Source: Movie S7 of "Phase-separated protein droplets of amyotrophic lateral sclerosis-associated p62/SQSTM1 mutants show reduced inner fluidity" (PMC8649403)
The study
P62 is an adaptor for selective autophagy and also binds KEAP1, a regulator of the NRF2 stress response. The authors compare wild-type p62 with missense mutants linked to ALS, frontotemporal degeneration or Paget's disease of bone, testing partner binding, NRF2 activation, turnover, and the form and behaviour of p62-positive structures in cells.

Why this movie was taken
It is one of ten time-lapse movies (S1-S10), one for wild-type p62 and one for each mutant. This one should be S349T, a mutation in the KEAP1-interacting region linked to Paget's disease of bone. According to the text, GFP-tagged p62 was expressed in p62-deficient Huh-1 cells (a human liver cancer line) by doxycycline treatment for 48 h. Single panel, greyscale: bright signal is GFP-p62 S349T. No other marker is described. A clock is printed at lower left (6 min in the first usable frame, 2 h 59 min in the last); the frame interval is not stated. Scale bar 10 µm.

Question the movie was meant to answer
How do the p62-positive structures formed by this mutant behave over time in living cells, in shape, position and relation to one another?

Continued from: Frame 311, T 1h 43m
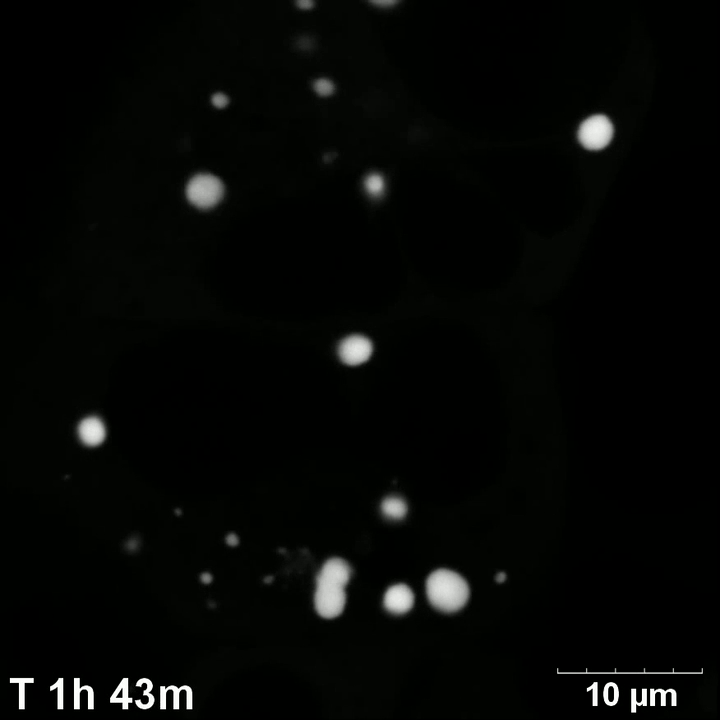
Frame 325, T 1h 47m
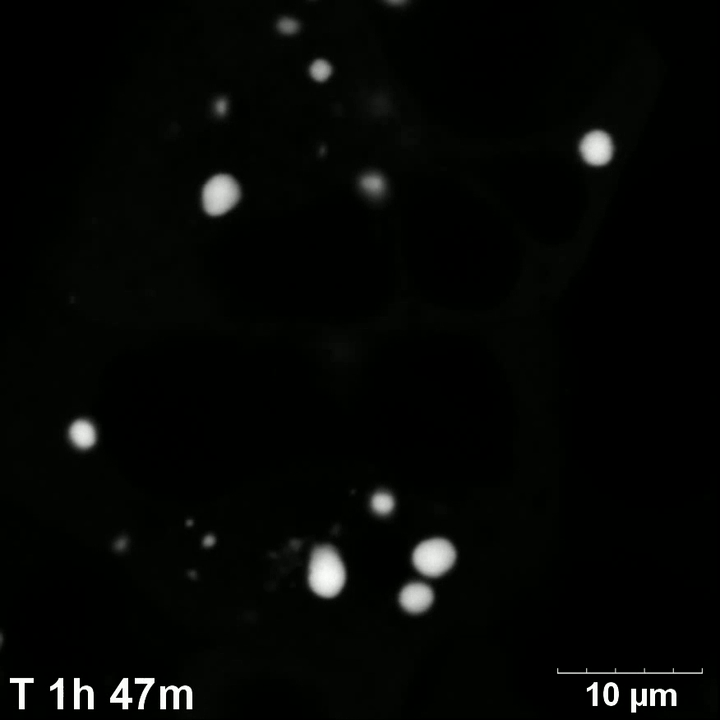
The lower-left pair of S349T bodies is passing the fusion test. The shallow waist largely fills by 1h 45m, leaving a small notch on one side that is gone by 1h 47m. The dumbbell shortens from about 4.2 to 3.7 µm and widens to roughly 2.5 µm, an egg shape with no internal cleft. This is what p62 contacts rearranging across a viscous junction would produce. It remains unrounded, and tilting in depth could shorten it too. Faint puncta stay against its narrower end, perhaps marking a tether, with no clear uptake.

The lowest pair closes from 3.4 to about 2.6 µm at 1h 44m, then pivots, ending near 3.0 µm with its dark cleft intact. The larger member's oval shape changes during this passage. Fusion therefore appears to depend on what lies at the contact, not just proximity.

The central body fades within about two minutes, leaving a blurred glow in place, so it probably left focus rather than being degraded. The upper-left body becomes angular again before smoothing.

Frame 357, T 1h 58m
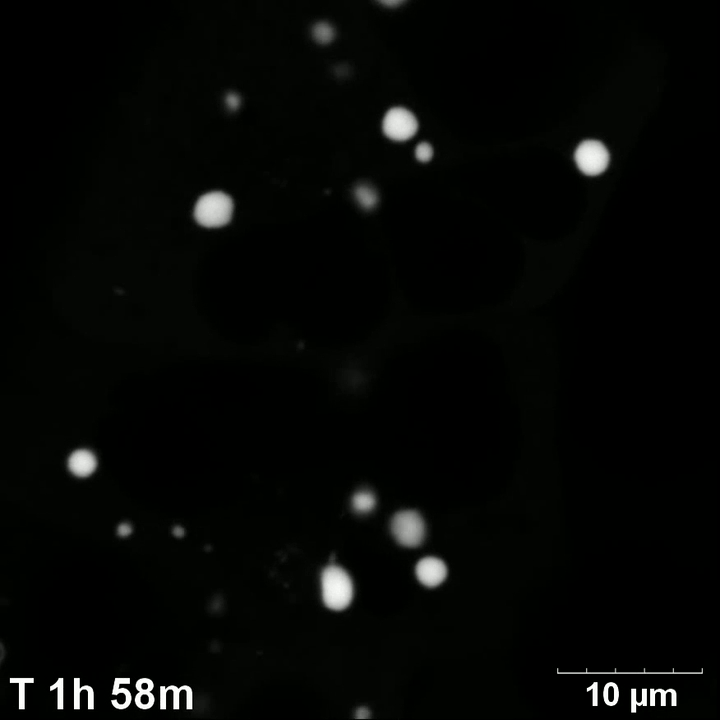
The fused lower-left S349T body has held together without its boundary reappearing, which strengthens the case for true fusion here. It behaves as one soft droplet under a local pull: by 1h 49m–1h 51m its upper end is drawn into a sharp cone pointing toward a small punctum, then the cone withdraws and only a thin strand remains at 1h 53m. The body shortens from 3.7 µm to about 2.8 by 2.4 µm at 1h 57m, then elongates again with a short tail. Surface tension probably competes with a tether on membrane or cytoskeleton, although tilting could contribute.

The lowest pair approaches to about 2.8 µm, then parts to 4.4 µm and ends near 3.4 µm, unmerged. Its larger member dims and looks two-lobed at 1h 53m, then is rounder by 1h 58m, so it may be compound, deformed or turning through focus.

In the upper cell, a round body of about 2.3 µm brightens within minutes from a blurred glow that has long sat above the presumed nuclei. It is probably an existing body, the large upper central one, coming into focus rather than new condensation, and a small body about 1.2 µm across now sits beside it. It is not the central body that faded earlier, whose glow remains in place in the lower cell.

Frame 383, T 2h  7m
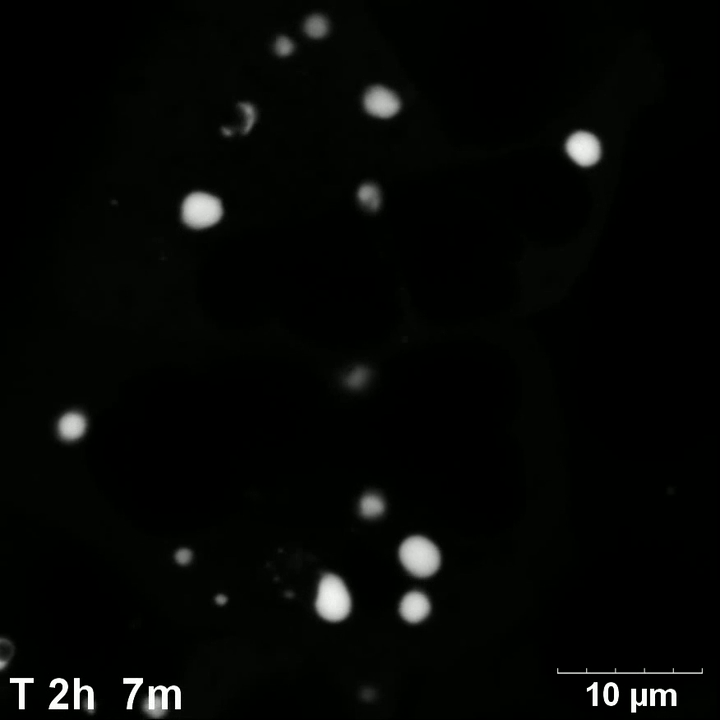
A small S349T body has probably fused with the large upper central one, the quickest merger yet. They begin about 2.5 µm apart and are still distinct at 2h 4m. By 2h 6m a single body tapers toward the partner's side, and at 2h 7m it is a smooth ellipse, about 2.6 by 2.1 µm, with the small body gone. Little p62 has to rearrange to absorb a small droplet, which may explain the speed.

The lowest pair shows the opposite outcome. They close to about 2.4 µm, and the smaller member flattens against the larger at 2h 4m. They then separate to 3.5 µm and the smaller one is round again, so even deforming contact can be reversible.

A compact upper-left punctum opens from 2h 4m into a cap, then a broken crescent around a dark core roughly 2 µm across. Its p62 is probably wetting an unlabelled vesicle, perhaps endolysosomal or autophagic; rotation of an existing cap is also possible. A similar ring lies at the far left edge.

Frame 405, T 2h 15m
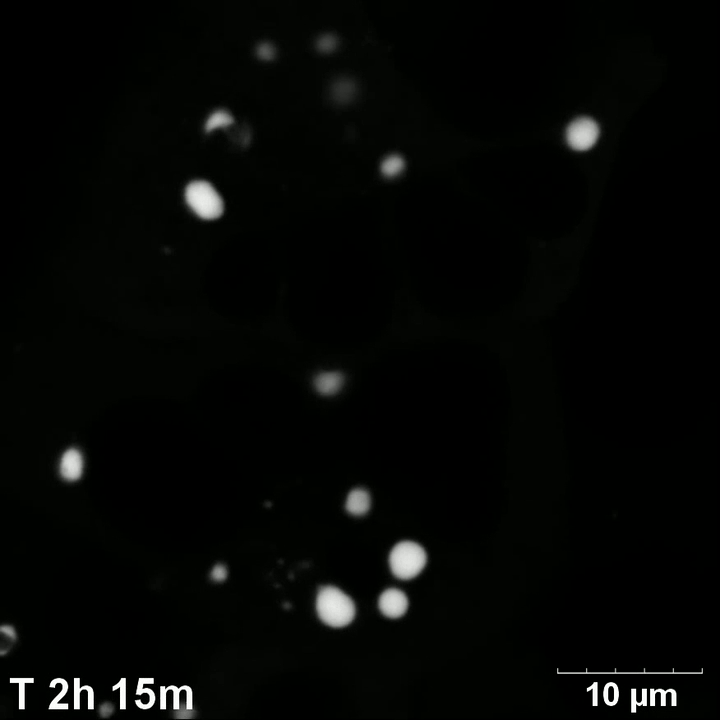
S349T p62 is probably coating unlabelled vesicles as well as forming free droplets. At the upper left, the thin, broken crescent becomes a thick cap from about 2h 10m, its concave face against the dark core, while the opposite arc fades to a dim patch. Surface tension could be gathering a wetting film on one side, but rotation or a shift in depth could look the same. The small central body also becomes crescent-like at 2h 12m, then compact, so its uneven interior may be a similar partial coat.

The lowest pair closes from 3.5 to about 2.5–2.6 µm by 2h 9m, appears to touch for several minutes, then parts to 3.1 µm with both members round. Sustained contact is again reversible, pointing to a barrier at their interface.

The fused lower-left body becomes less tapered without regaining a cleft, supporting slow relaxation. The upper central body blurs, probably leaving focus, so its proposed merger remains untested.

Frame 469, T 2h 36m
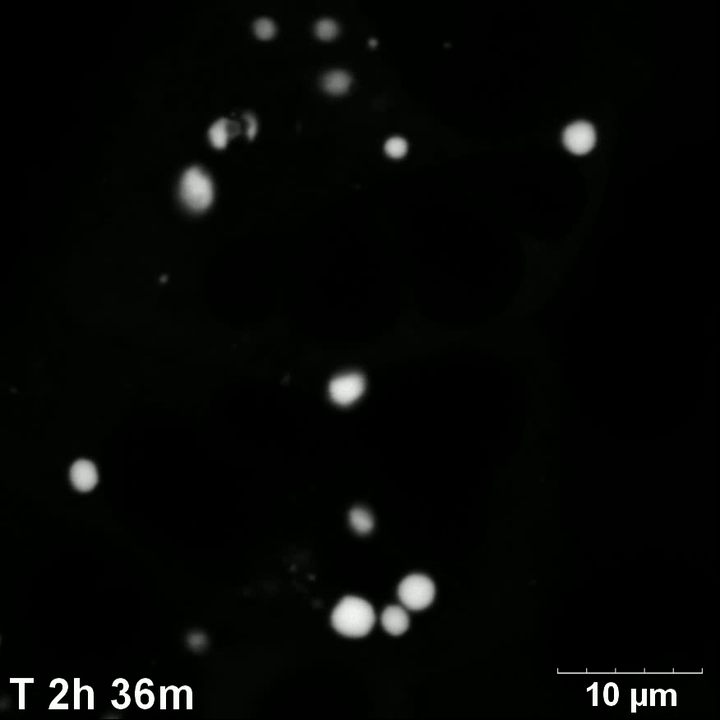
The fused lower-left S349T body has now nearly finished relaxing, the strongest evidence here that this mutant forms viscous, liquid-like condensates. It is drawn to a point again at 2h 22m, loses the point stepwise, and is almost round by 2h 36m, about 3.0 by 2.9 µm with no cleft. Rounding took about 50 minutes after contact, probably because repeated pulling opposed surface tension.

Its neighbours again resist merging. The lowest pair closes to about 2.4 µm and appears to touch from 2h 18m onward, yet stays two bodies, while the fused body approaches the smaller member to 2.9 µm across a visible gap.

The large upper central body drifts in and out of focus, near 2h 22m and again toward 2h 36m, as one nearly round body without its small partner, which supports the earlier merger; dim notches near 2h 24m hint at an uneven interior. In the lower cell, the central body that faded before 1h 47m returns to focus from about 2h 18m as a bright ellipse, confirming that its loss was a change of depth. The upper-left coat, which I thought might be gathering on one side, instead holds two opposing caps around the dark core from about 2h 18m. This fits partial wetting of an unlabelled vesicle, with p62 patches that have not coalesced.

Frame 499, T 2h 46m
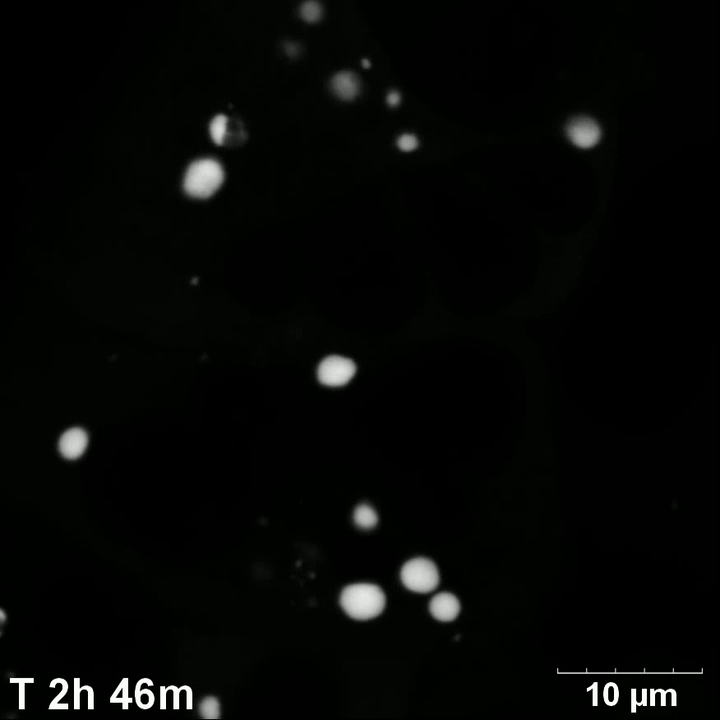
The small S349T body in the lowest pair rolls around its larger partner without merging, which fits a weak attachment that permits sliding or a shared flow that carries both. Between 2h 36m and 2h 43m it swings by about 75°, from the side facing the fused body to the opposite side. The pair tightens to about 2.2–2.3 µm between centres at 2h 39m–2h 41m, where the facing surfaces look slightly flattened, then opens to about 2.8 µm with both nearly round. Whatever separates them probably lets them slip while blocking coalescence.

The fused body stretches from nearly round to about 3.1 by 2.6 µm by 2h 46m without a cleft. Its relaxation was therefore less final than I said, and local stress or turning still shapes it.

At the upper left, the opposing caps give way by 2h 46m to one thick, flat-faced cap against dark spaces edged by faint p62. This suggests a coat on several clustered vesicles; rotation or refocusing could explain the change. The large body beside it becomes rounder.

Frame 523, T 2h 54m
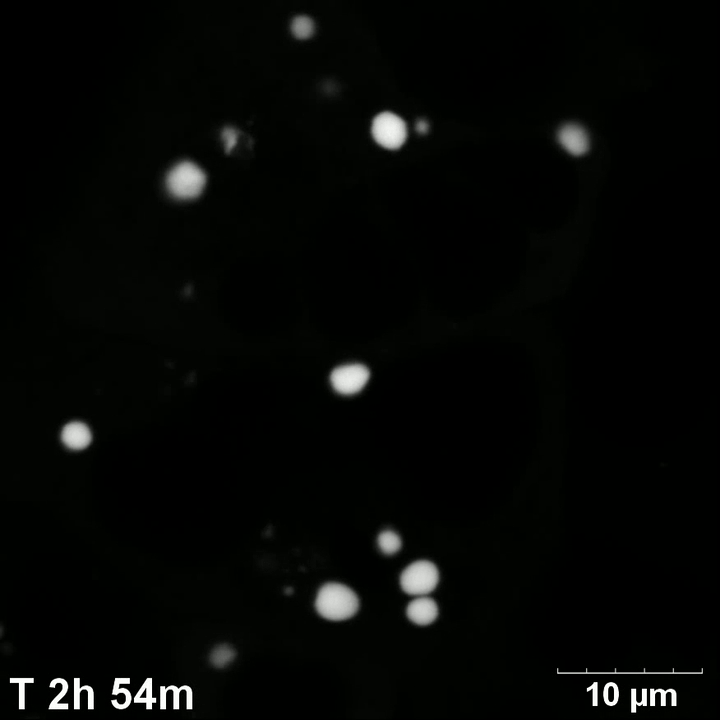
A small S349T body has fused with the large upper central one, with fuller intermediate stages than the earlier small merger there. The small body is the one that earlier squeezed between the upper cell's presumed nuclei. They touch by 2h 50m, form a blunt dumbbell by 2h 51m, and become an ellipse by 2h 53m, then a nearly round body of about 2.6 by 2.4 µm. The p62 network evidently still rearranges within minutes at this contact, and a nearby punctum stays separate.

The large upper-left body again shows its compound nature: from 2h 47m a notch deepens, and at 2h 49m–2h 50m one brighter and one dimmer lobe lie side by side. By 2h 54m it looks single and nearly round, probably because the lobes have turned into depth, although fresh merging is possible. Its neighbouring vesicle coat breaks into dim, angular fragments as it rotates, leaves focus or rearranges.

In the lowest pair, the small member swings back by about 60° from 2h 47m and presses against its partner at 2.3 µm, still unmerged. A third body approaches from 5.5 to 3.2 µm.

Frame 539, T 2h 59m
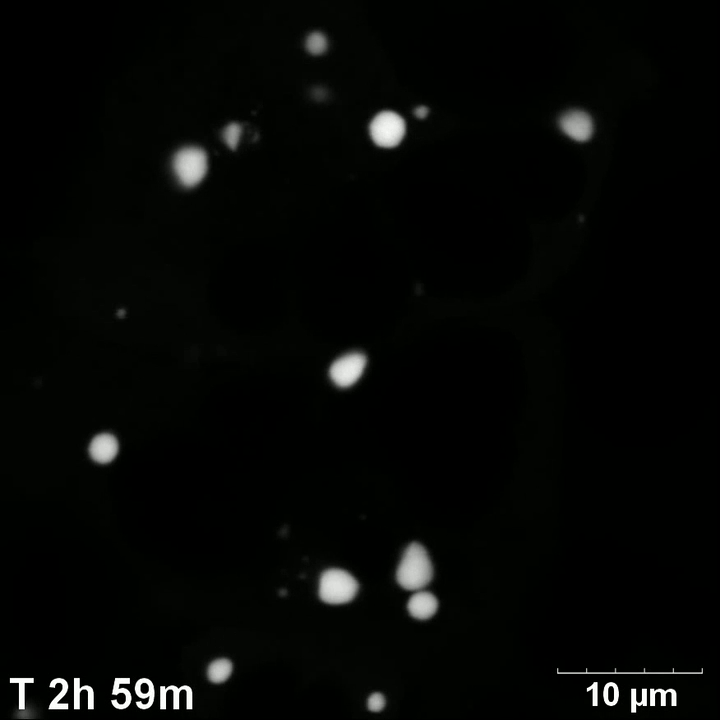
The large S349T body of the lowest pair appears to fuse with the third body while still resisting its long-term partner, which says the most yet about what blocks fusion. The newcomer closes from 3.2 µm, touches by 2h 57m and forms a waisted dumbbell at 2h 58m. By 2h 59m the two are one teardrop, about 3.4 by 2.6 µm, with no cleft. The small partner on the opposite side stays round behind a dark line. The large body's p62 can therefore still rearrange within minutes, so a skin sealing its whole surface is unlikely; the barrier probably lies at that one contact or on the small partner. Overlap in depth could mimic the merger, and rounding is not seen before the movie ends.

The upper central body is now round, about 2.5 µm, supporting its earlier fusion, although a punctum nears it at 2h 55m and leaves unmerged. The lower-left body is again drawn to a point, then becomes compact. Overall, S349T forms mobile, deformable, viscous condensates that fuse selectively.

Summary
P62 polymerises and binds ubiquitin chains, which in other work makes it condense into bodies that gather autophagy cargo and KEAP1. Here GFP-p62 S349T, without endogenous p62, had already formed about ten large bodies in two adjoining cells by 6 min, and similar numbers remained at 2h 59m. No body clearly nucleated or was degraded; most brightness changes fit movement through focus.

The bodies travelled several micrometres within their own cell, probably carried by cytoplasmic flow or tethers, and repeatedly stretched and recovered; one was squeezed between presumed nuclei around 1h 31m. Some fused. The lower-left pair joined at 1h 42m–1h 47m and was nearly round by 2h 36m, though later pulled out of shape. The large upper central body probably absorbed small partners at 2h 4m–2h 7m and 2h 50m–2h 54m. A notched body smoothed by about 10 min, reopened a cleft at 15–16 min, then became uniform and round by 20 min. Other encounters failed: the lowest pair met repeatedly from about 1h 12m without merging. The upper-left pair looked merged by 26 min but showed two lobes again at 36 min and later.

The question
S349T bodies are mostly rounded, mobile and deformable. They behave like viscous condensates that can fuse within minutes and relax over minutes to tens of minutes, but contact often ends in separation or lasting apposition. Fusion is best shown at 1h 42m–1h 47m, with rounding by 2h 36m, and at 2h 50m–2h 59m for the upper central body. Resistance shows at 1h 31m, 2h 7m and 2h 59m.

The movie answers the question partly. Shape and movement are clear, but a single focal plane leaves some contacts and mergers uncertain. In the wild-type movie of this set, bodies also fuse, and resolved bodies fall from about 16 to 5 in three hours, whereas here the count does not fall; one field each, with different crowding, cannot show that S349T is the cause. Internal mobility is not measured here. In the companion bleaching movies a spot refills over several minutes in one S349T body, much as in one wild-type body, while a commentary by authors of this work reports reduced inner fluidity in all seven mutants of this region (PMC11864674).

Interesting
1. Fusion is selective. At 2h 57m–2h 59m one body appears to merge with a newcomer while its long-term partner stays separate. A membrane or ubiquitin-rich layer at that contact could block coalescence; other work finds autophagy vesicles gathering around p62 bodies (PMC10643672). I am moderately confident of the selectivity and unsure of its cause. Fast 3D imaging with membrane, LC3 and ubiquitin markers, plus FRAP, would test it.

2. p62 forms caps and broken rings around dark cores (2h 4m–2h 46m), and dark spots or slits appear briefly inside bodies (17 min, 1h 35m). This could be wetting or trapping of endolysosomal or autophagic vesicles, or a hollow condensate. I am confident of the shape and unsure of the core. LAMP1, LC3 and lipid-droplet labels with correlative electron microscopy would identify it.

3. The lower-left body is repeatedly drawn to a point, often toward puncta (1h 4m–1h 8m, 1h 38m–1h 53m, 2h 22m). A membrane or cytoskeletal tether could be pulling it, but flow or tilting remains possible, so confidence is low to moderate. Microtubule and ER labels, followed by nocodazole, would test this.

